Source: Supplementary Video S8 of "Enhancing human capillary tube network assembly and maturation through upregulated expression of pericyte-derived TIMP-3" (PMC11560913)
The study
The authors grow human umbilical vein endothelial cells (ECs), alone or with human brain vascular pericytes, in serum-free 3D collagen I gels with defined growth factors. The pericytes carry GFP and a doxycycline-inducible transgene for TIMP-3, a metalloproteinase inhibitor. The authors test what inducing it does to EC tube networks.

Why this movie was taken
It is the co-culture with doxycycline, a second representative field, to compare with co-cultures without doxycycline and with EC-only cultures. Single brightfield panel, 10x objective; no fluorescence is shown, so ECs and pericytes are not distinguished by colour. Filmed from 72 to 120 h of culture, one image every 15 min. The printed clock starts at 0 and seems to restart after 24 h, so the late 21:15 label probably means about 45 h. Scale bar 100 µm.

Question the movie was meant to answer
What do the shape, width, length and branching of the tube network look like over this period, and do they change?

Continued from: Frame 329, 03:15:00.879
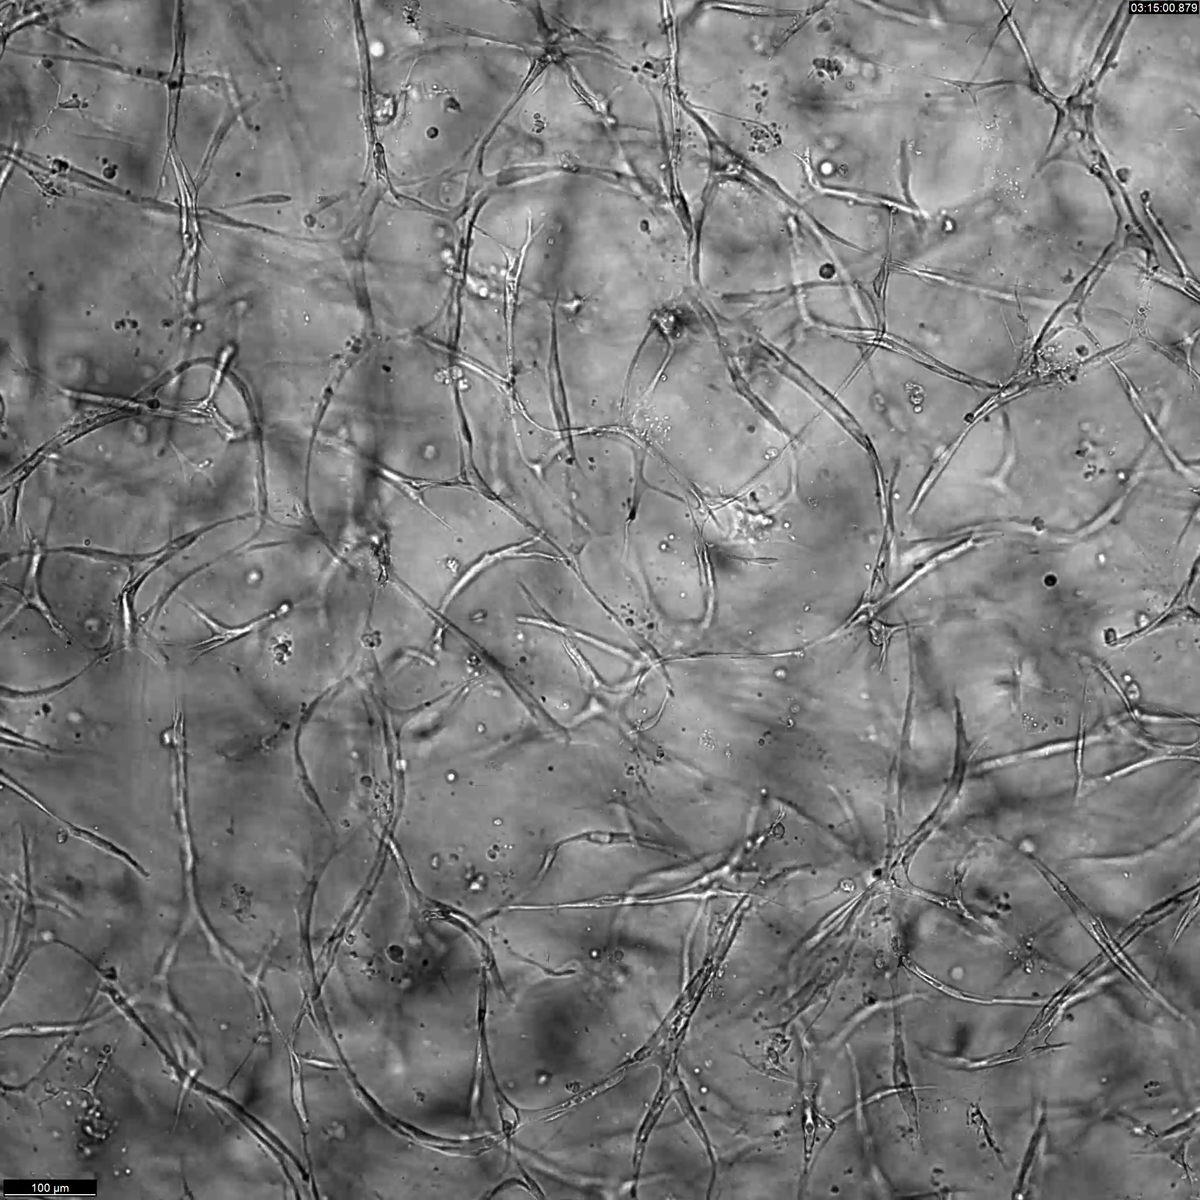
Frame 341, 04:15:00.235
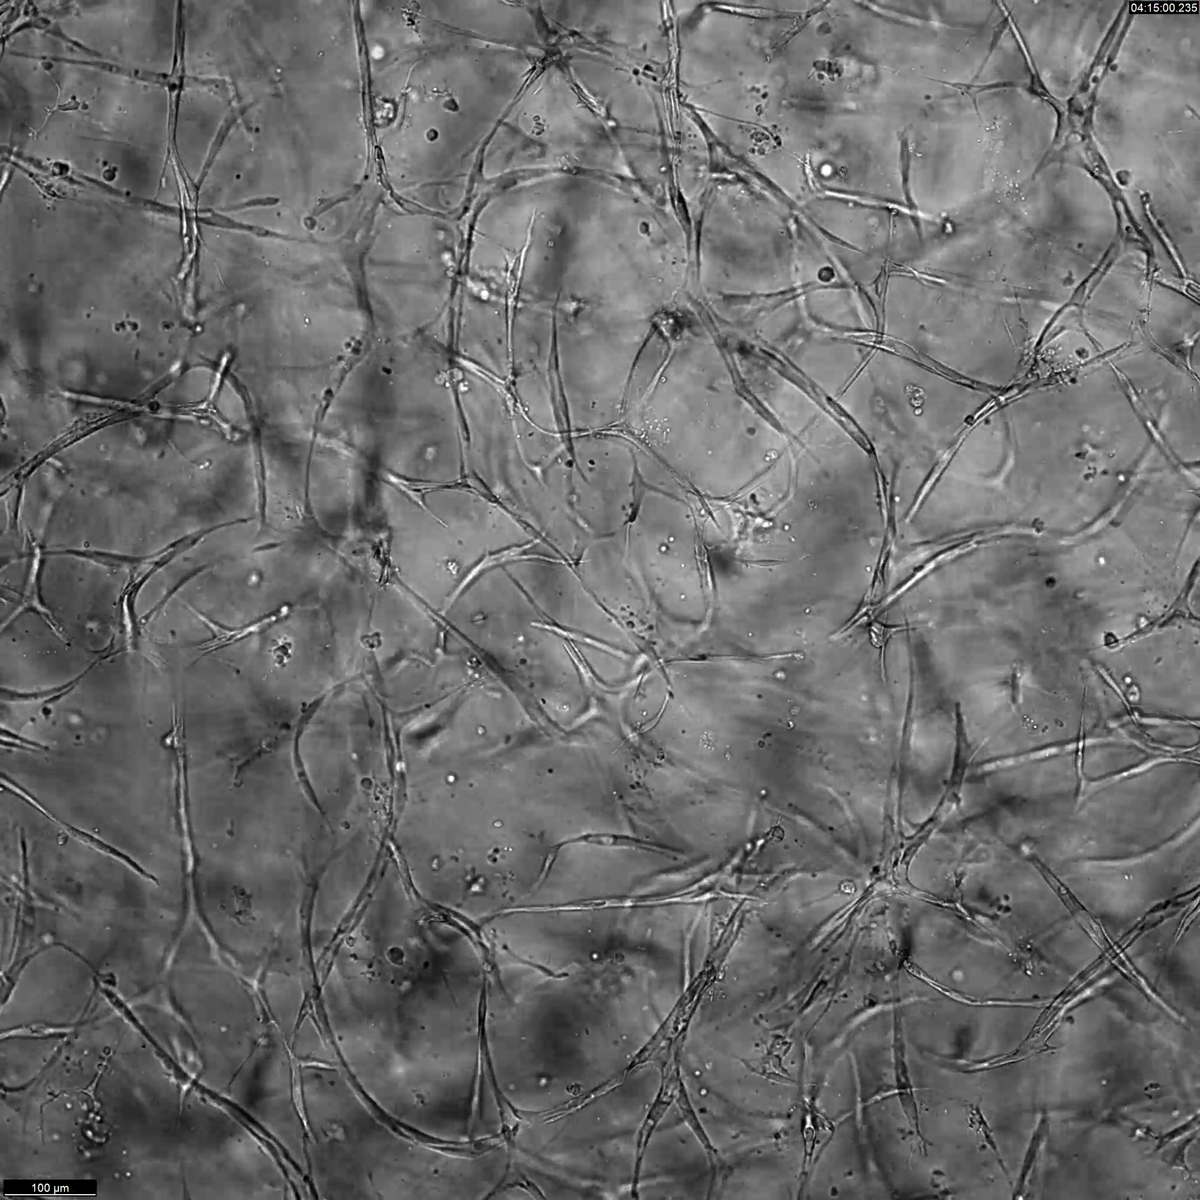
The cells are still letting go of thin links and pulling spread processes back toward tubes, while the trunks hold their calibre. The slender cord from the small X-shaped crossing near the centre to the junction at the foot of the large right-hand arc parts near that junction. It leaves a straight free process and a short spur roughly 30-40 µm apart, with local focus loss a possible contributor.

The grainy cell between the diagonal tube and its parallel branch becomes less spread and gathers against the diagonal's upper end, which suggests that it has reduced its reach and is settling along a tube, though whether it is an EC or a pericyte is unknown. The fine process below fades only in its middle stretch; both ends remain, so it is thinning rather than withdrawn. Nearby, the parallel branch puts out a straight tail roughly 30 µm long, so protrusion continues alongside retraction.

Adhesion turnover and actomyosin tension probably drive these exchanges. An hour without visible widening is compatible with restrained matrix proteolysis, but does not demonstrate TIMP-3's effect.

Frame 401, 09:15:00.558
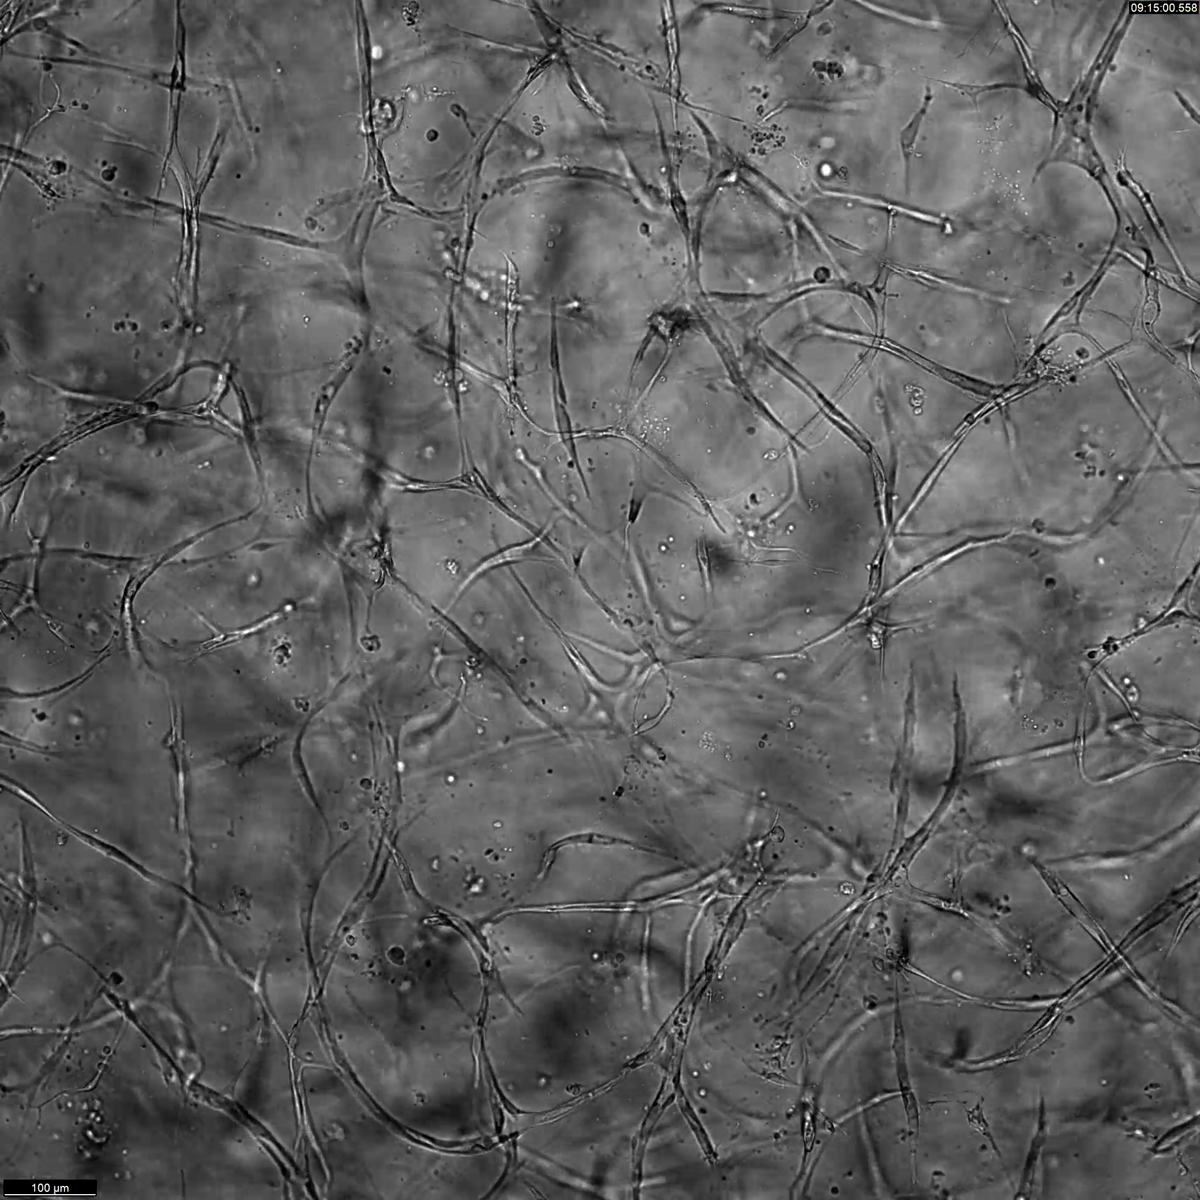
The cells mostly remake and reinforce links over these 5 h, so the separation I described at 04:15 was reversible. From the X-shaped crossing near the centre, the free process and the facing spur rejoin by about 06:00, then persist as a smooth, curved cord. On the right, the long tube that had ended freely beside the elbowed trunk advances its tip and joins the trunk by about 08:00, making a new V-shaped junction. Above the diagonal tube, a thin strand becomes a continuous arch into the neighbouring junction, and a straight strand now spans the base of the large right-hand arc. At lower left, a tube end advances roughly 90 µm to meet or cross a vertical trunk.

Losses continue: a hooked process under the right-hand tube withdraws over several hours, and a U-shaped cord near the centre shortens to a stub.

Tips probably re-enter collagen tunnels left by earlier links, then adhesion and actomyosin tension smooth the new cords; refocusing may exaggerate some. Most trunks remain narrow, and the diagonal tube has slimmed to about 16 µm, so cells migrate and reconnect without general widening. That is compatible with TIMP-3-restrained proteolysis, but needs the comparison cultures.

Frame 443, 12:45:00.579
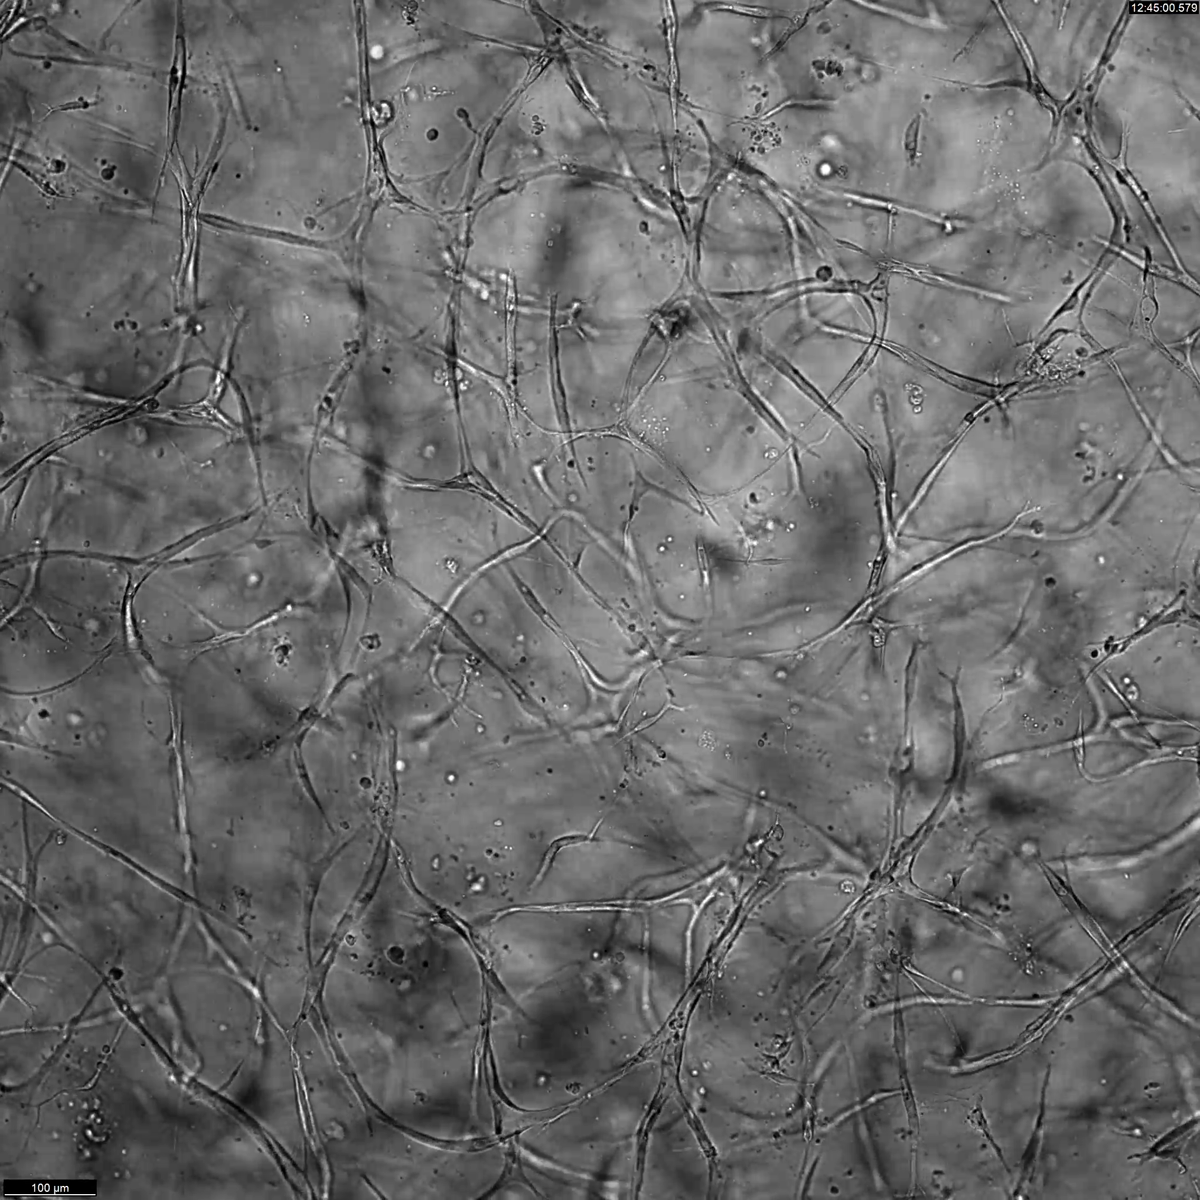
The cells are still swapping links, with as much building as loss and no general widening. To the right of centre, a fine process of about 100 µm that crossed below the diagonal tube progressively becomes a smooth, curved cord, running from the node above toward that tube. Slender processes seem to act as forerunners here: cells probably follow them or an old tunnel, then fill out the track. In the middle of the network, a limb that ended freely now continues over as an arch.

Below the diagonal, by contrast, the branch heading right separates visually from the curved tube beyond it by about 11:00. Its end then frays into a small fork and stays there, which suggests a lost junction followed by renewed probing; focus may exaggerate the gap. A hooked process nearby also withdraws, and a small central loop opens.

Trunks remain narrow, so the persistent motility again argues against a general block, without testing TIMP-3 itself.

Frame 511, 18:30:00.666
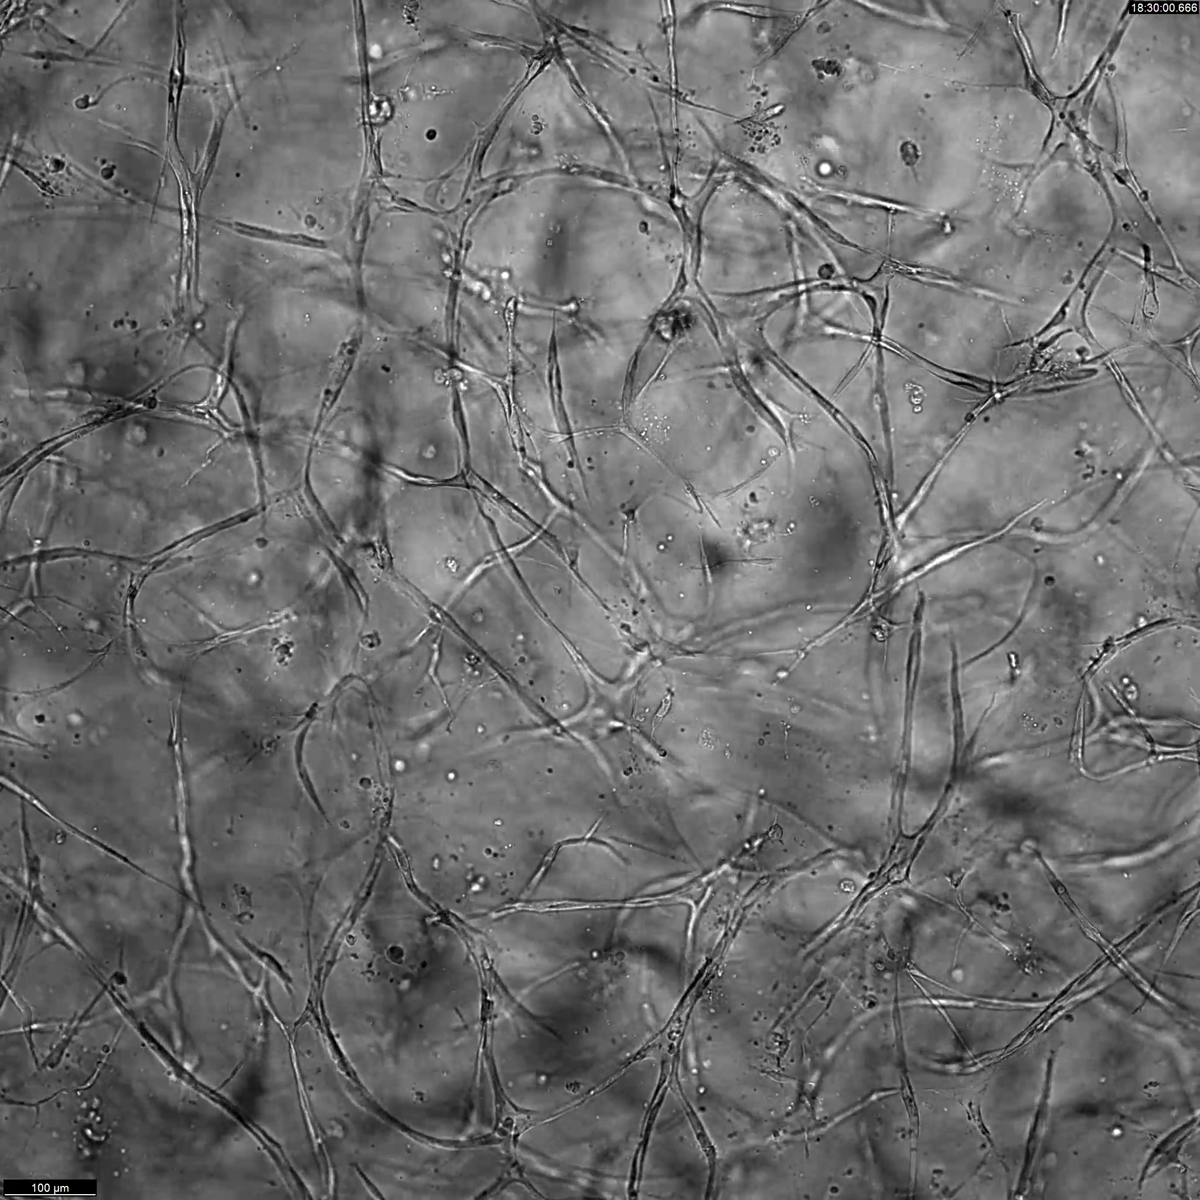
The cells are rerouting links again, joining more than they drop, while trunk width holds. The curved cord that filled out by 12:45 loses its lower reach toward the diagonal tube, ending in a short free process. Within about 3 h, a straight strand below its upper node becomes continuous with the trunk, so the reinforced link I described was soon exchanged for another.

Left of the central junction, a downward strand extends roughly 100 µm to the top of an arch, and a nearby free-ended tube joins the node above. At the elbowed trunk's foot, one limb reaches about 50 µm farther and merges with its partner as a smooth U. Meanwhile, a cross-link at upper left loses its anchor.

Tip migration, perhaps along old tunnels, then tension smoothing the joins, probably drives this. An isolated spindle-shaped cell near the upper right rounds within about an hour and stays rounded for hours, more like death than division. Narrow trunks remain compatible with restrained proteolysis, without showing TIMP-3 is responsible.

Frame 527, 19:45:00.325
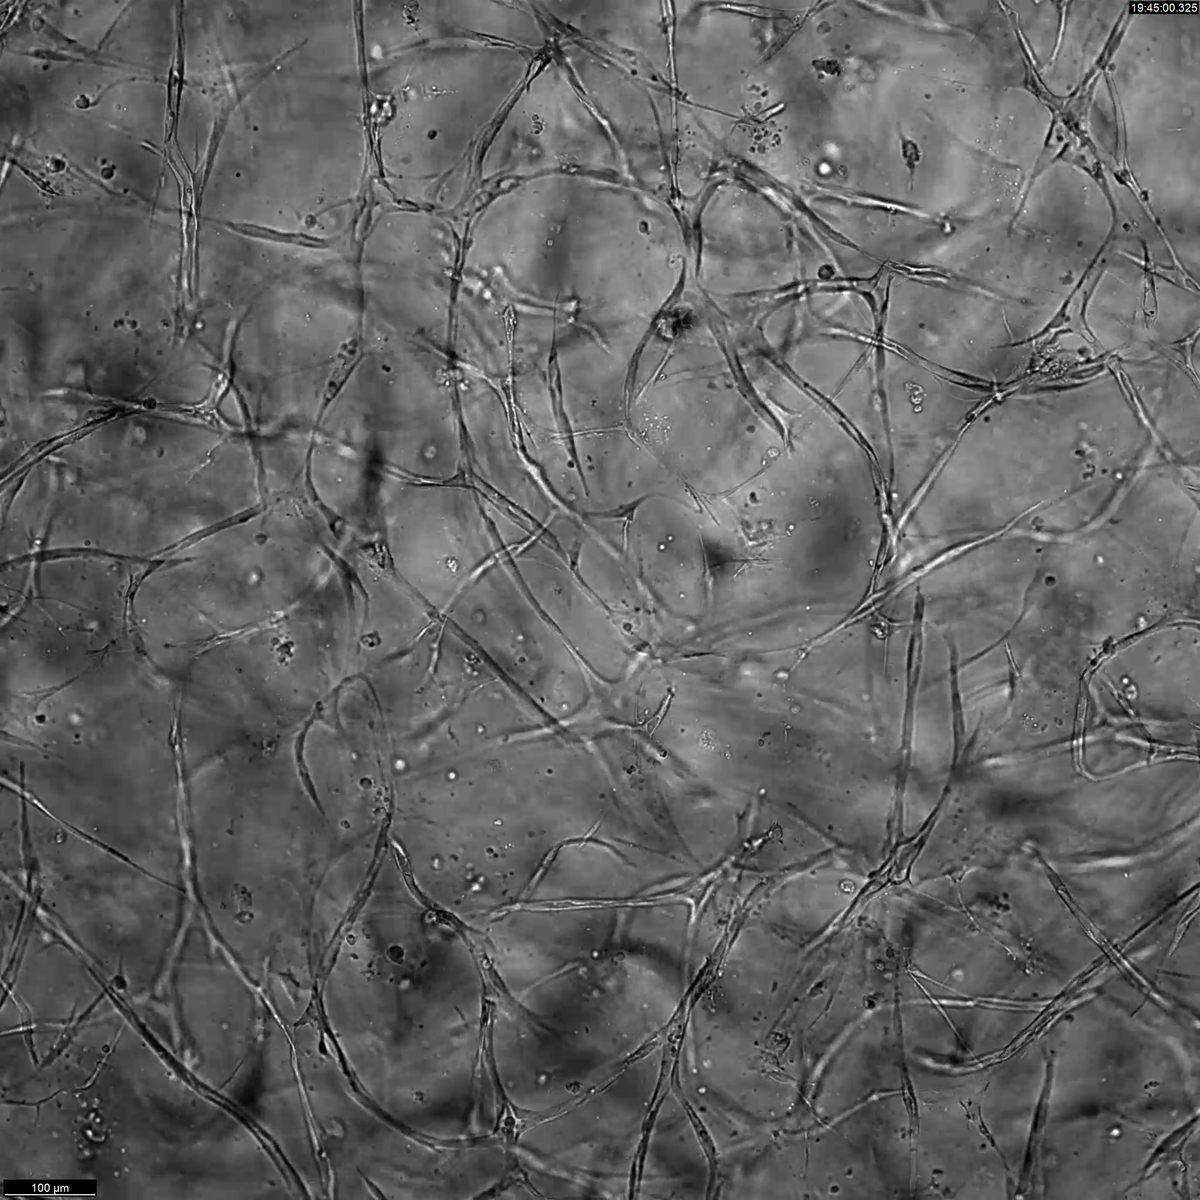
The cells keep probing and smoothing local links over these 75 min, while the trunks hold their course and width. Near the middle of the network, a small strand end broadens into a three-cornered cell body and sends a thin, arched process roughly 60 µm into the open gel to its right. To its upper left, a beaded strand becomes a smoother, more continuous cord running into the same group of tubes. Actin-driven protrusion, then contraction along the joined cells, would explain both.

Retraction continues nearby: a branched sprout beside the central junction loses about 50 µm, and fine processes at the forked free end of a tube below the large upper junction shorten. The isolated rounded cell near the upper right now appears to have a short tail, so my reading of death is less secure; it may be respreading.

This motility without visible widening remains compatible with TIMP-3 restraining proteolysis, but does not test it.

